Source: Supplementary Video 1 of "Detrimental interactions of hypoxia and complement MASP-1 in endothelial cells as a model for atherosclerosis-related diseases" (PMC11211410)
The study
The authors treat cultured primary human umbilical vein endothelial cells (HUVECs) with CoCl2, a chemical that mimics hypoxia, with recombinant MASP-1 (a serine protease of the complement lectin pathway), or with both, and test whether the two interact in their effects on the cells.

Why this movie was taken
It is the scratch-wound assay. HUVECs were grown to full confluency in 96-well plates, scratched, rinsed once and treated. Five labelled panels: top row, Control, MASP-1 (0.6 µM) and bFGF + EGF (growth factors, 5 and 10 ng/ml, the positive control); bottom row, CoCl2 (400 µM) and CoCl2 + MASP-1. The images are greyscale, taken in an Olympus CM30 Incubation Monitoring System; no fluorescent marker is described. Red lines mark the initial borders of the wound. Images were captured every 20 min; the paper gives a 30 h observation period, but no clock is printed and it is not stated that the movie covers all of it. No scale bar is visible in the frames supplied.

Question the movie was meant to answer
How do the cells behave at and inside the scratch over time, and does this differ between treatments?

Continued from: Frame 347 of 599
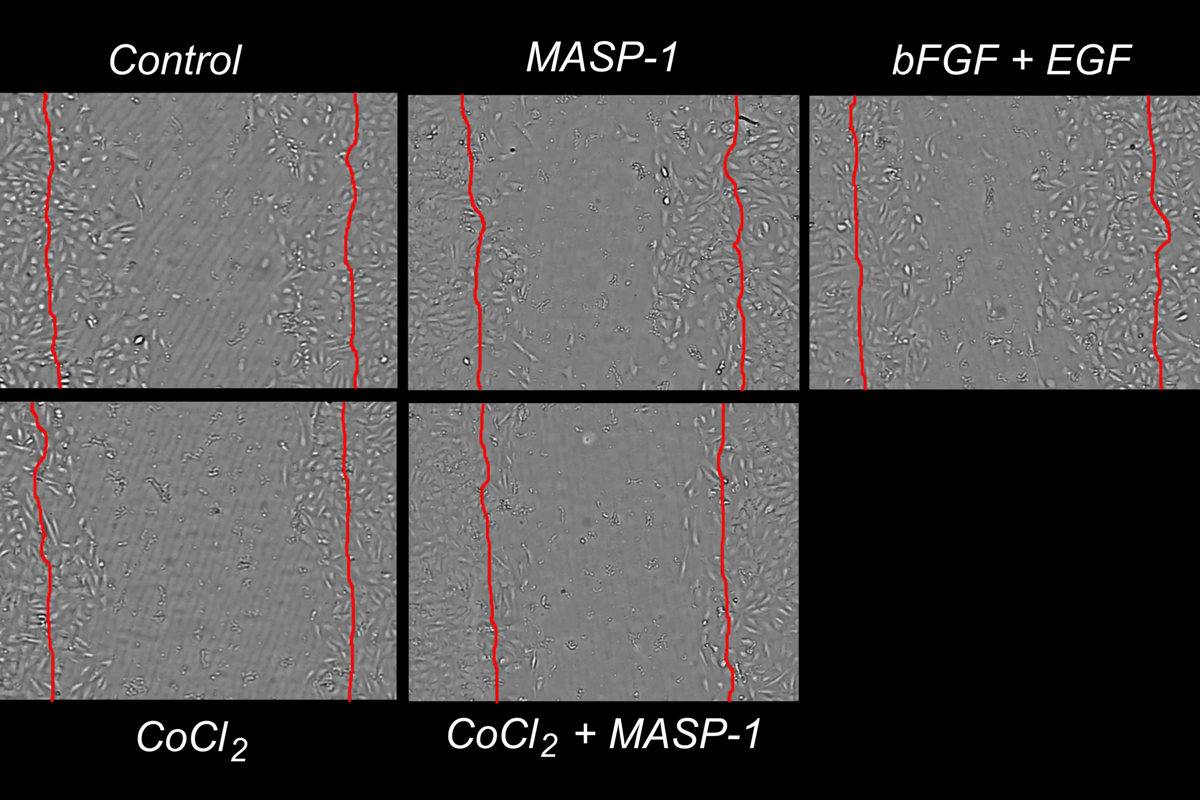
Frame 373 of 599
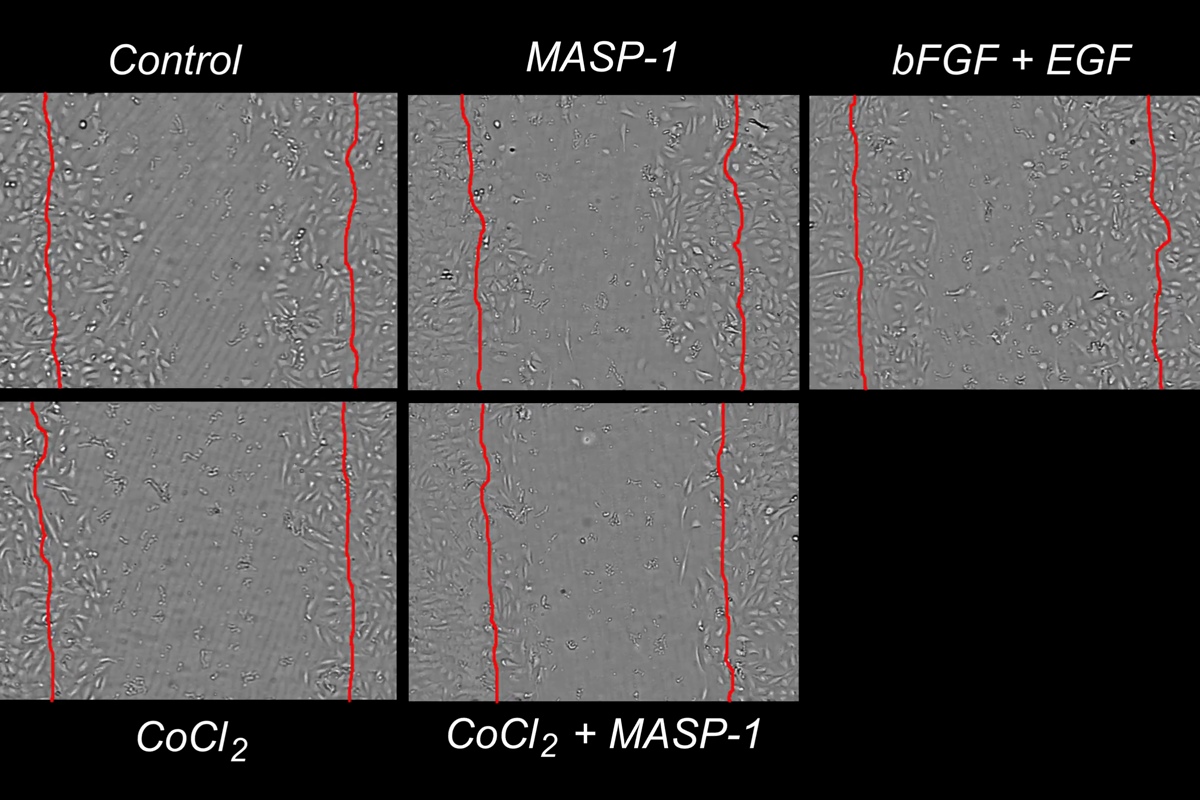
Control cells are still dividing at and ahead of the front. A pale, flat HUVEC in open matrix draws in to a bright oval, becomes a close pair at the same spot, and the two bodies separate as flat daughters: mitotic rounding, cytokinesis and re-spreading in little more than an hour. Not every bright body behaves this way. One irregular refractile body behind the lower leaders brightens to a tight ball with a thin process and dims again, but it has lain at that spot for hours and stays bright and lumpy, far too long for mitosis. It is probably a dying or dead cell.

Migration itself is slow. Control leaders gain only a little, and at the opposite border the loosened tangle gathers again among spread cells, consistent with repeated traction. MASP-1 cells along the favoured front stretch into spindles while the opposite fringe thickens slightly, so the response is less lopsided. bFGF + EGF keeps wide, loose bands; a pale, flat cell there has just contracted into a dark-edged, refractile spindle, as a cell entering mitosis would.

CoCl2 cells push modestly farther from both borders, mostly as separate elongated cells, which supports slowed rather than blocked recruitment. The combination shows little advance beyond an isolated spindle, so MASP-1 still does not visibly offset cobalt.

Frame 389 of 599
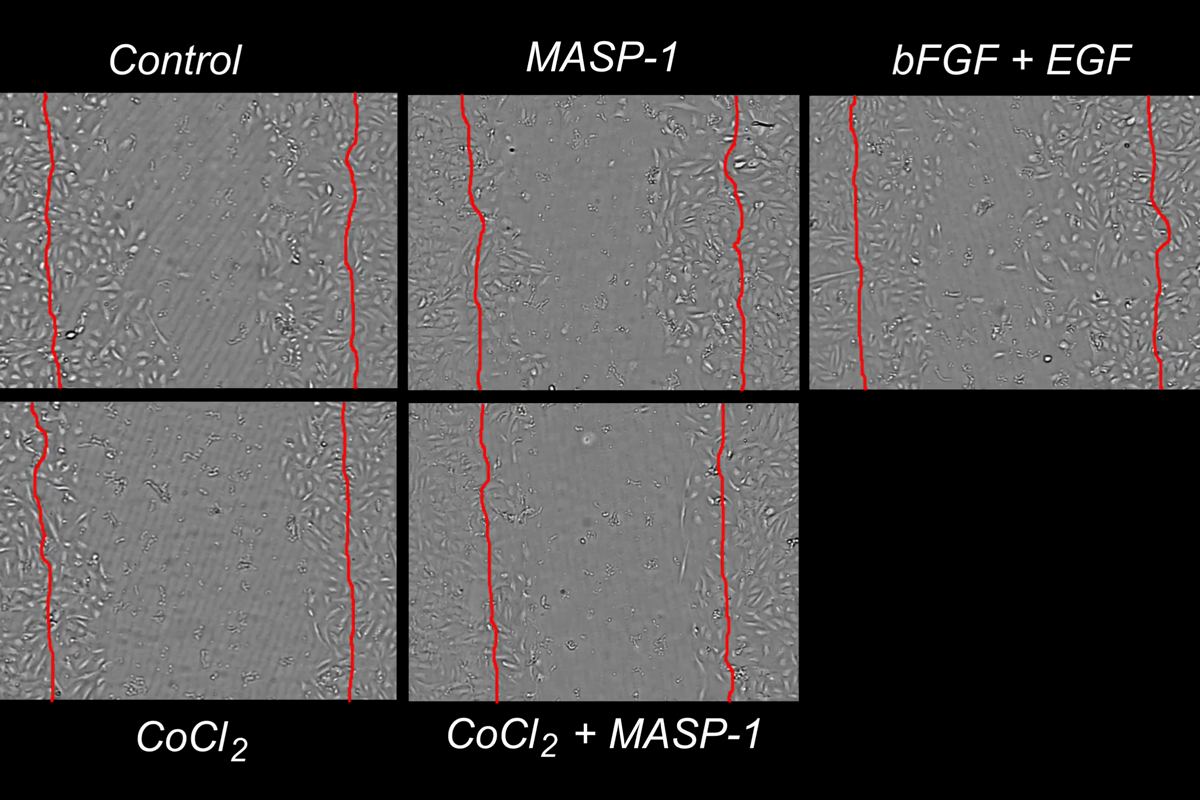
A growth-factor-treated HUVEC completes the rounding it had begun. In bFGF + EGF, the dark-edged spindle shortens into a tight ball and then becomes two touching bodies at the same place. These lose most of their refractility one capture later among flat cells. Spindle, ball, pair and re-spreading within about 80 min fit mitosis, so I read this as division rather than a shed cell drifting by.

Control cells also divide, including one ahead of the front that is a tight ball and then a close pair, while leaders gain only slightly. At the opposite border the beaded row breaks into a looser, less refractile group while the lower tangle persists, so spread cells around it are probably still pulling the pieces about. Beside the lower border, the long-lived refractile body is suddenly drawn out into a bright streak and then compacts into a rounded body and a smaller piece. This abrupt change after many quiet hours suggests a dead or dying cell being pulled loose, perhaps by neighbours.

MASP-1 and CoCl2 fronts barely change. With the combination, long spindles lie ahead of one border but roughly parallel to it, so these cells can elongate without clearly advancing, and rescue remains unseen.

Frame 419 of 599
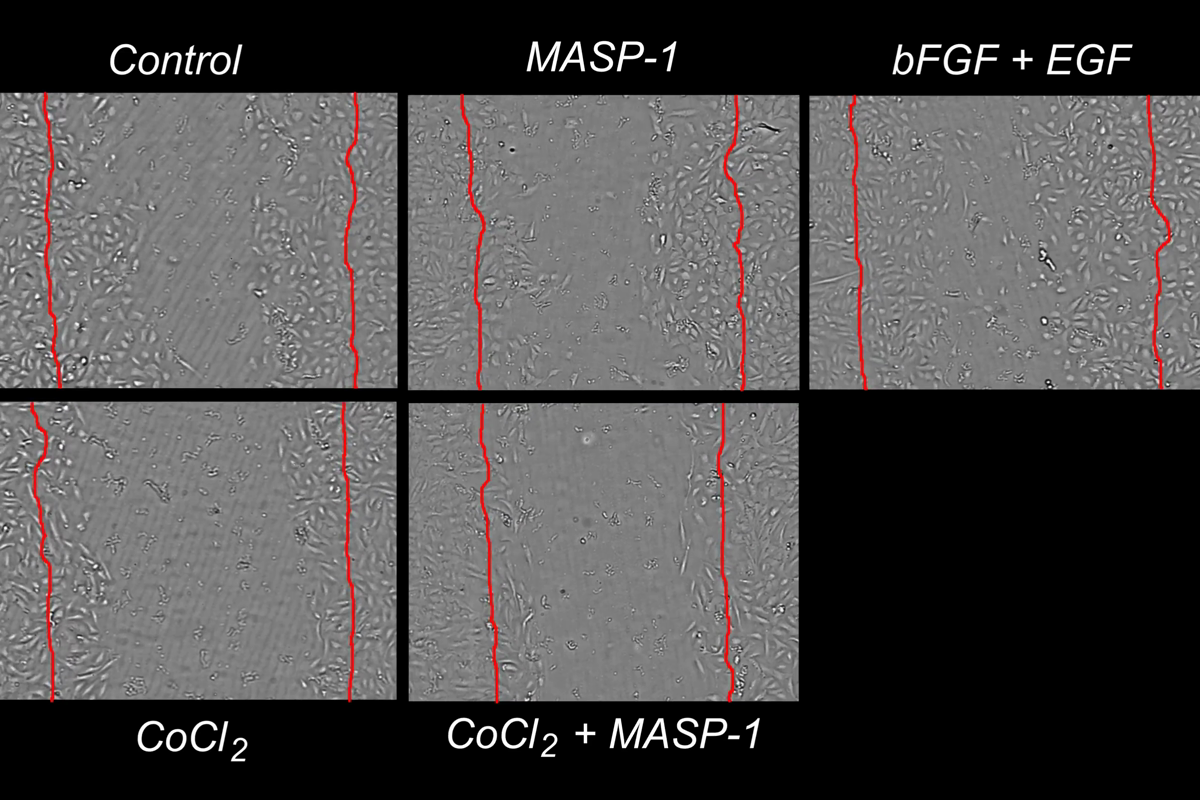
Growth-factor-stimulated HUVECs are now spreading across much of the remaining bFGF + EGF gap. One band reaches deep into the wound as many separate cells, while the opposite front gains less. A sparse central strip is still open, so this is dispersed migration, with some division, rather than closure by an intact sheet. Within the advancing band a very long, flat spindle contracts into a brilliant, dark-edged one and is in at least two parts one capture later, at the same place. A resident cell has therefore rounded up there, probably to divide.

Control fronts gain little, but a slender HUVEC crawls ahead of the lower group, stretched between its front and trailing end. At the opposite front, a cell is briefly a tight ball and then loses most of its refractility near the same place, which fits mitotic rounding, and elsewhere in the well a bright spindle becomes a close pair. The conspicuous body beside the lower border, by contrast, breaks into small dark and bright pieces and fades, as a dead cell being dispersed or cleared would.

MASP-1 and CoCl2 fronts change only slightly. In the combination, a few cells gather behind the border-parallel spindles, thickening that fringe slightly; this is too little to show that MASP-1 overcomes cobalt's restraint.

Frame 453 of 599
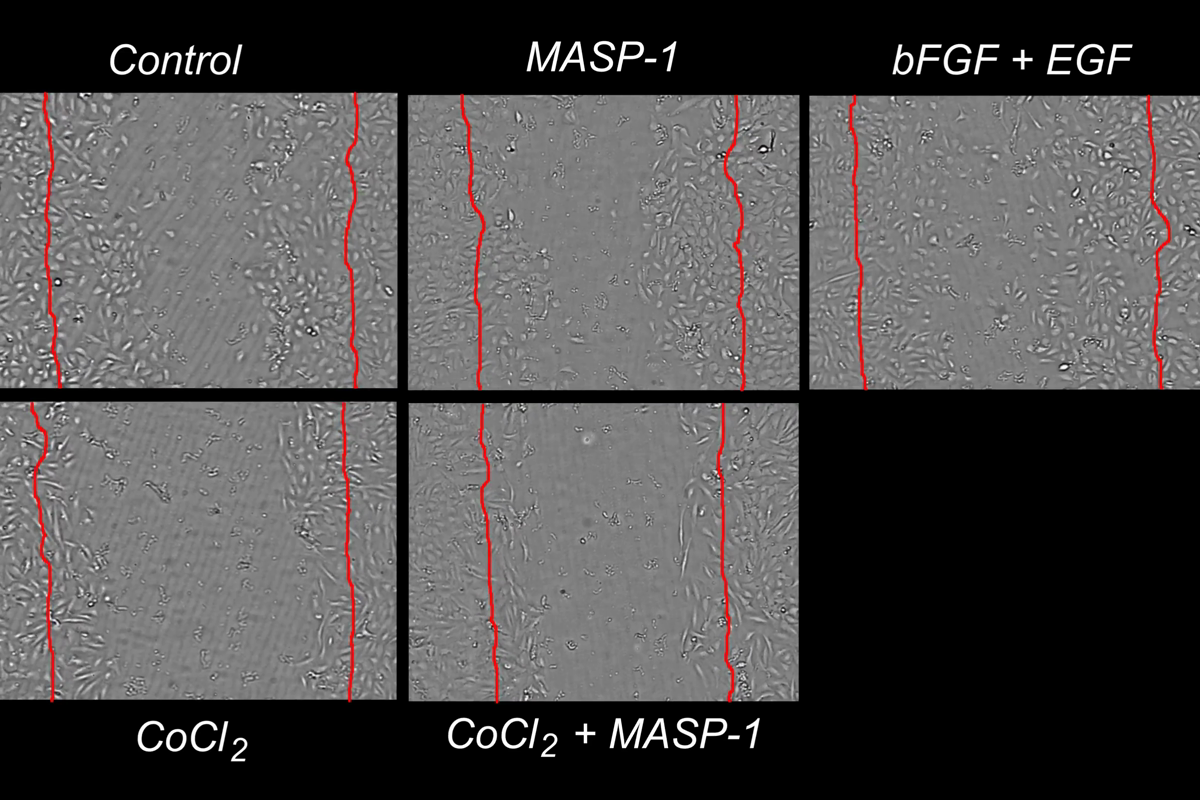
Growth-factor-driven HUVECs are bringing the two fronts close to meeting. With bFGF + EGF, separate cells now occupy much of the former central strip, and the previously lagging front has spread farther inward, especially in its lower half. Because the cells remain loosely spaced in the middle, this still looks like dispersed crawling, helped by division, rather than sealing by a junction-linked sheet.

Control leaders gain only slightly while flat cells persist around the opposite tangle. Division continues there: near the opposite border a cell is a bright ball in one capture, a small close pair in the next and flat after that, all in place. Other refractile bodies in the Control band are seen in only one capture, and because mitosis here passes through its bright stage in one to three captures, a single sighting cannot separate a dividing cell from settled material.

MASP-1 fronts change little, but a flat cell beside its favoured border becomes a dumbbell-shaped pair, separates and re-spreads, so MASP-1 does not block division. CoCl2 fronts are nearly static. In the combination, elongated cells thicken one fringe modestly, including its upper stretch, so some cobalt-treated cells remain motile, but MASP-1 still shows no clear rescue.

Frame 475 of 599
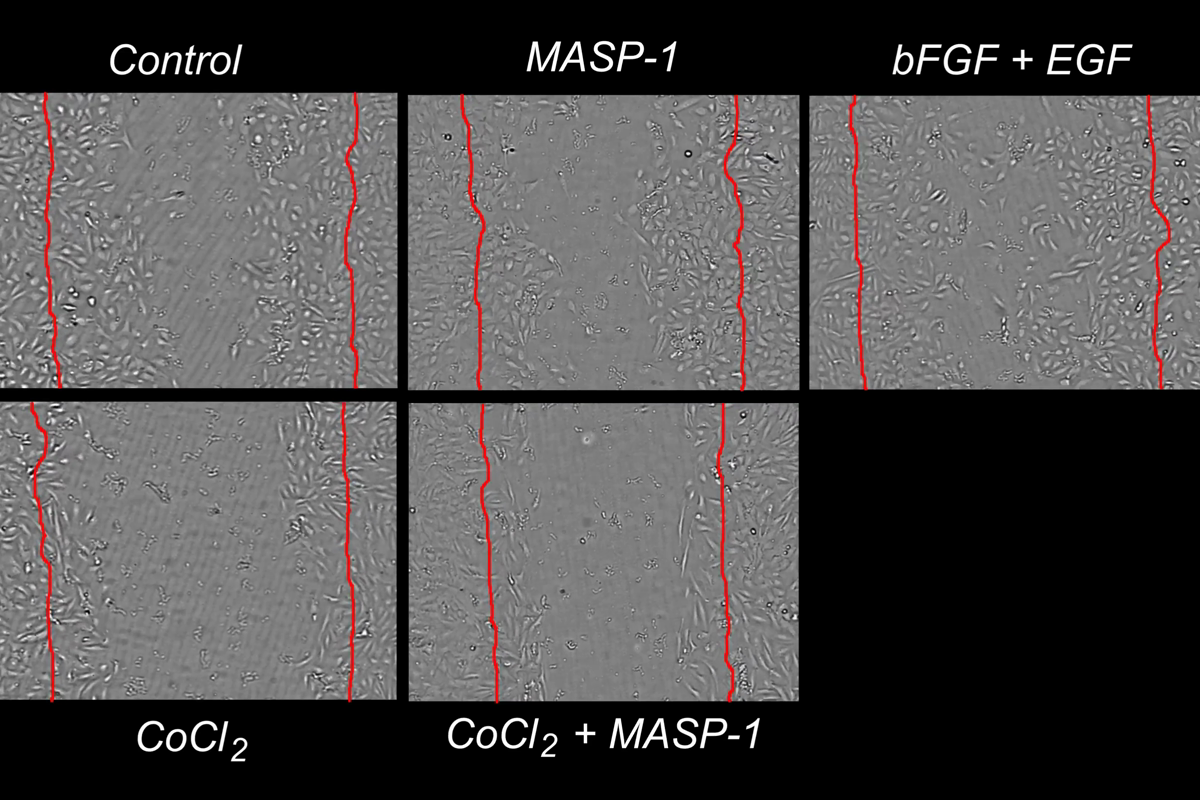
The growth-factor-treated HUVECs are redistributing within the nearly bridged wound rather than sealing it. With bFGF + EGF, long spindles and broadly flattened cells lie within the bands, but the middle stays sparsely occupied, especially its lower part, so "close to meeting" suggested more imminent closure than this interval shows. Motile cells with weak junctional restraint probably keep changing direction and separating after contact, which spreads them without forming a sheet.

In Control, a slender HUVEC now stretches ahead of the upper group, while the rest of that front and the cells around the tangle gain little. In the lower band two neighbouring cells round up together: a flat spindle is replaced by a close pair and a flat, angular cell beside it by a tight ball. Since each occupies the place of a cell seen one capture earlier, these are most likely cells at successive stages of mitosis rather than drifting debris.

MASP-1 gains slightly at most, still mainly on its favoured side. CoCl2 fronts hardly move, and in the combination the border-parallel spindles persist without clear inward advance, so there is still no visible rescue.

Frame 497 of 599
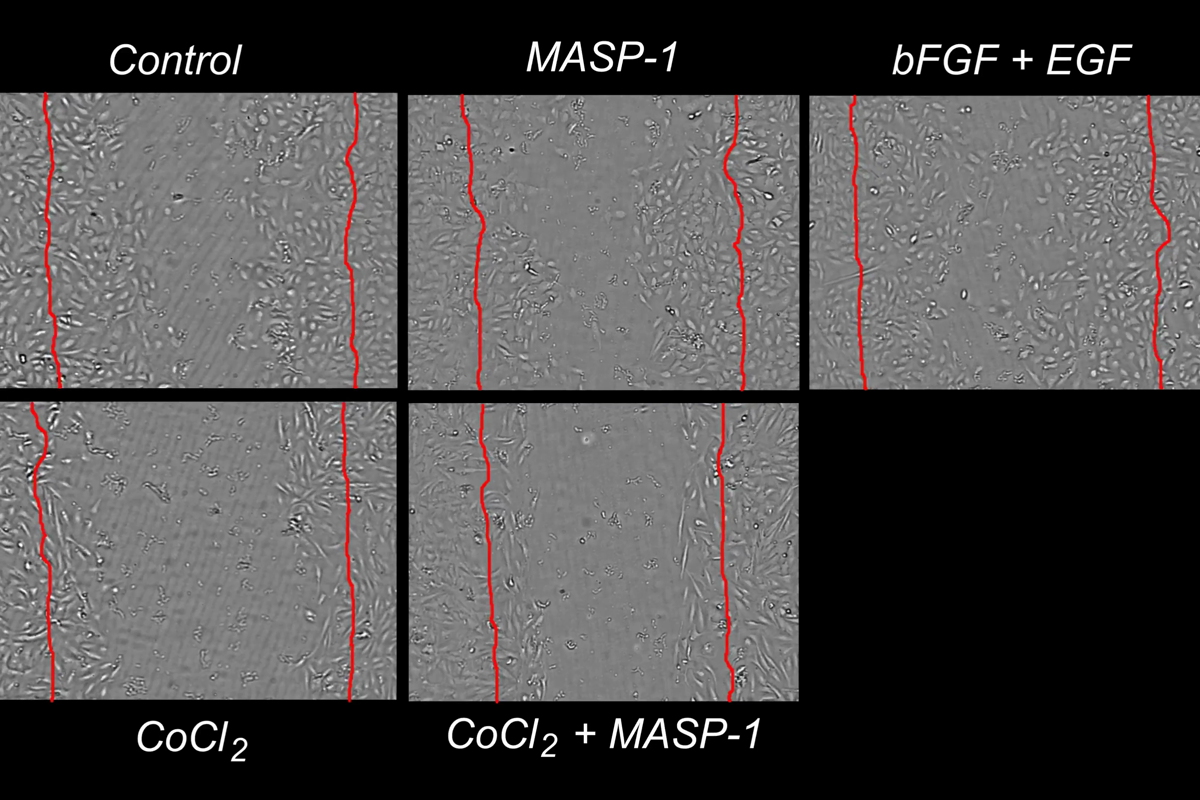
The growth-factor-treated HUVECs are still filling the near-bridged wound as individuals. With bFGF + EGF, more small, separate cells now dot the middle, and several of the conspicuous long spindles are gone or less obvious. Those cells have probably retracted their trailing ends or re-spread among neighbours. The lower middle remains thin, so the two populations intermingle loosely without forming a continuous sheet.

Control fronts barely advance, but the well keeps gaining cells. The close pair in its lower band has lost its brightness, leaving only flat cells, and the ball beside it is gone in the same capture. On the opposite side, near the stranded material, a flat cell is replaced by a close refractile pair at the same spot, with only flat cells there 20 min later. Both fit cytokinesis and re-spreading, although the daughters soon merge with their neighbours. The lower tangle has drawn together again, consistent with continuing traction.

MASP-1 and CoCl2 fronts are nearly static. In the combination, border-parallel spindles persist and the fringes hardly deepen, so cobalt's restraint holds, with no visible rescue by MASP-1.

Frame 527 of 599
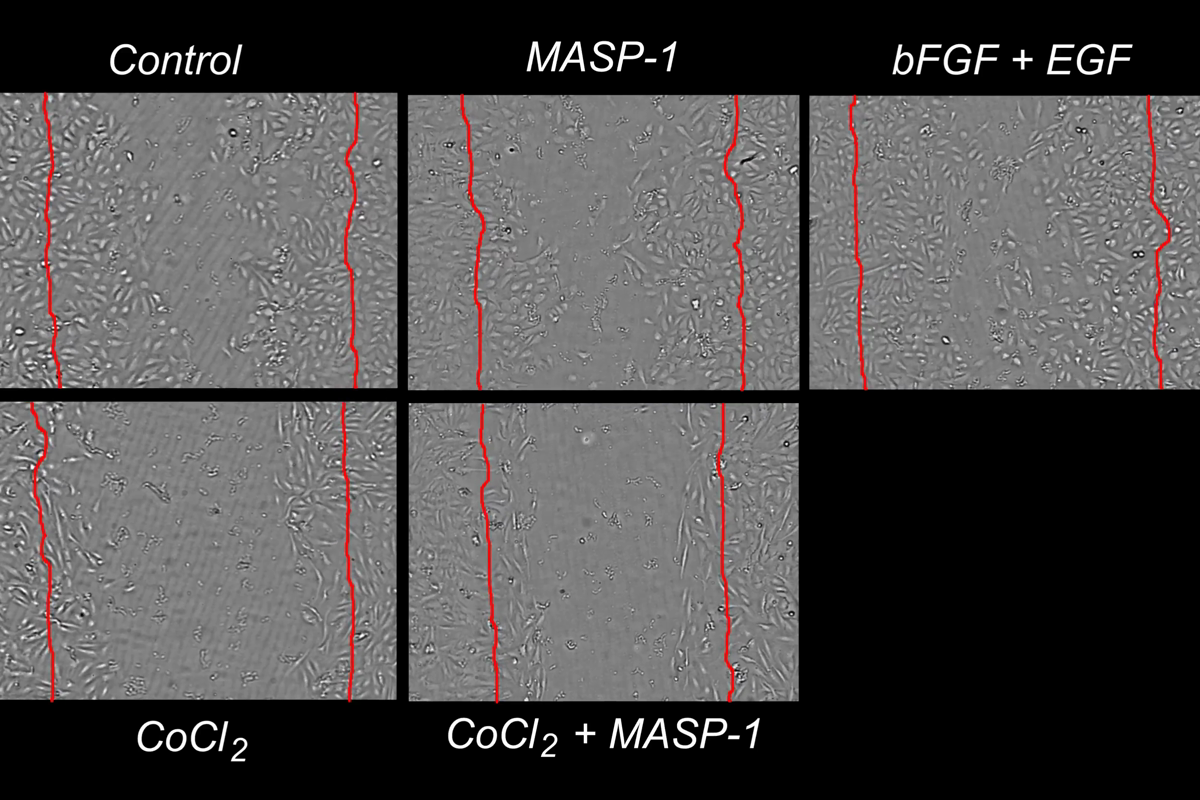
The HUVECs outside cobalt are crawling and dividing slowly, and one MASP-1 leader explores far ahead. That cell, on the favoured front, is drawn out into several processes well ahead of its neighbours, as when protrusion pulls in more than one direction without strong cell-cell contacts. The front as a whole moves only a little, about as much as Control, and the opposite front edges forward at its lower lobe, so the response is modest but not stalled.

With bFGF + EGF, spindle cells now radiate around a compact clump in the upper middle, consistent with cells adhering to loose material and pulling it together, as in Control. Several cells there are seen as close pairs where a single cell lay one capture before, so division is still adding cells, though the lower middle stays sparse.

Control fronts gain little. Near the opposite front a bright spindle shortens step by step into a tight ball that stays put for several captures and then becomes oval and fades into small pieces. The gradual contraction shows that this was a resident cell; it may have divided or, given its long rounding, died.

CoCl2 and combination fronts remain nearly static, with no visible rescue.

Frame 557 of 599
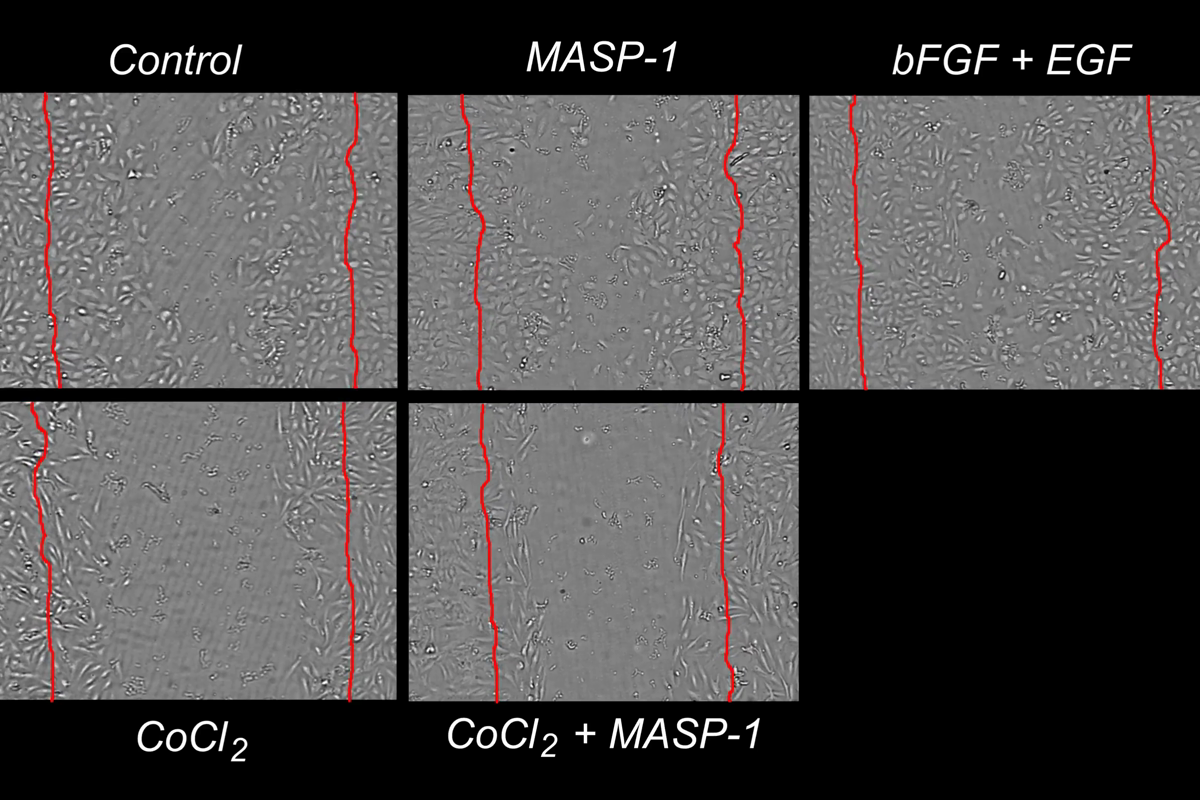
The HUVECs are mostly remodelling their shape and contacts now, with slow net advance in the wells without cobalt. The MASP-1 leader that had reached out with several processes keeps its position but no longer stands out as a star-shaped cell; it has become a curved, elongated cell, so it has probably withdrawn some of them. Exploratory protrusions need not become lasting advance, although the MASP-1 fronts as a whole do edge inward.

With bFGF + EGF, the spindles around the upper clump are also less conspicuous and the clump is looser, which suggests that traction on this material is reversible. Separate cells occupy the middle, but its lower part remains thin. Behind one border a spindle cell becomes a striking close pair and then flat cells within two captures, so division continues.

In Control, an arc of cells behind the upper front rearranges, and flat cells persist around the opposite tangle. A close refractile pair replaces a flat cell and is gone one capture later, again as expected for division.

CoCl2 fronts stay nearly static, with no division seen. The combination keeps long, border-parallel spindles, so its cells can elongate, but MASP-1 still shows no visible rescue.

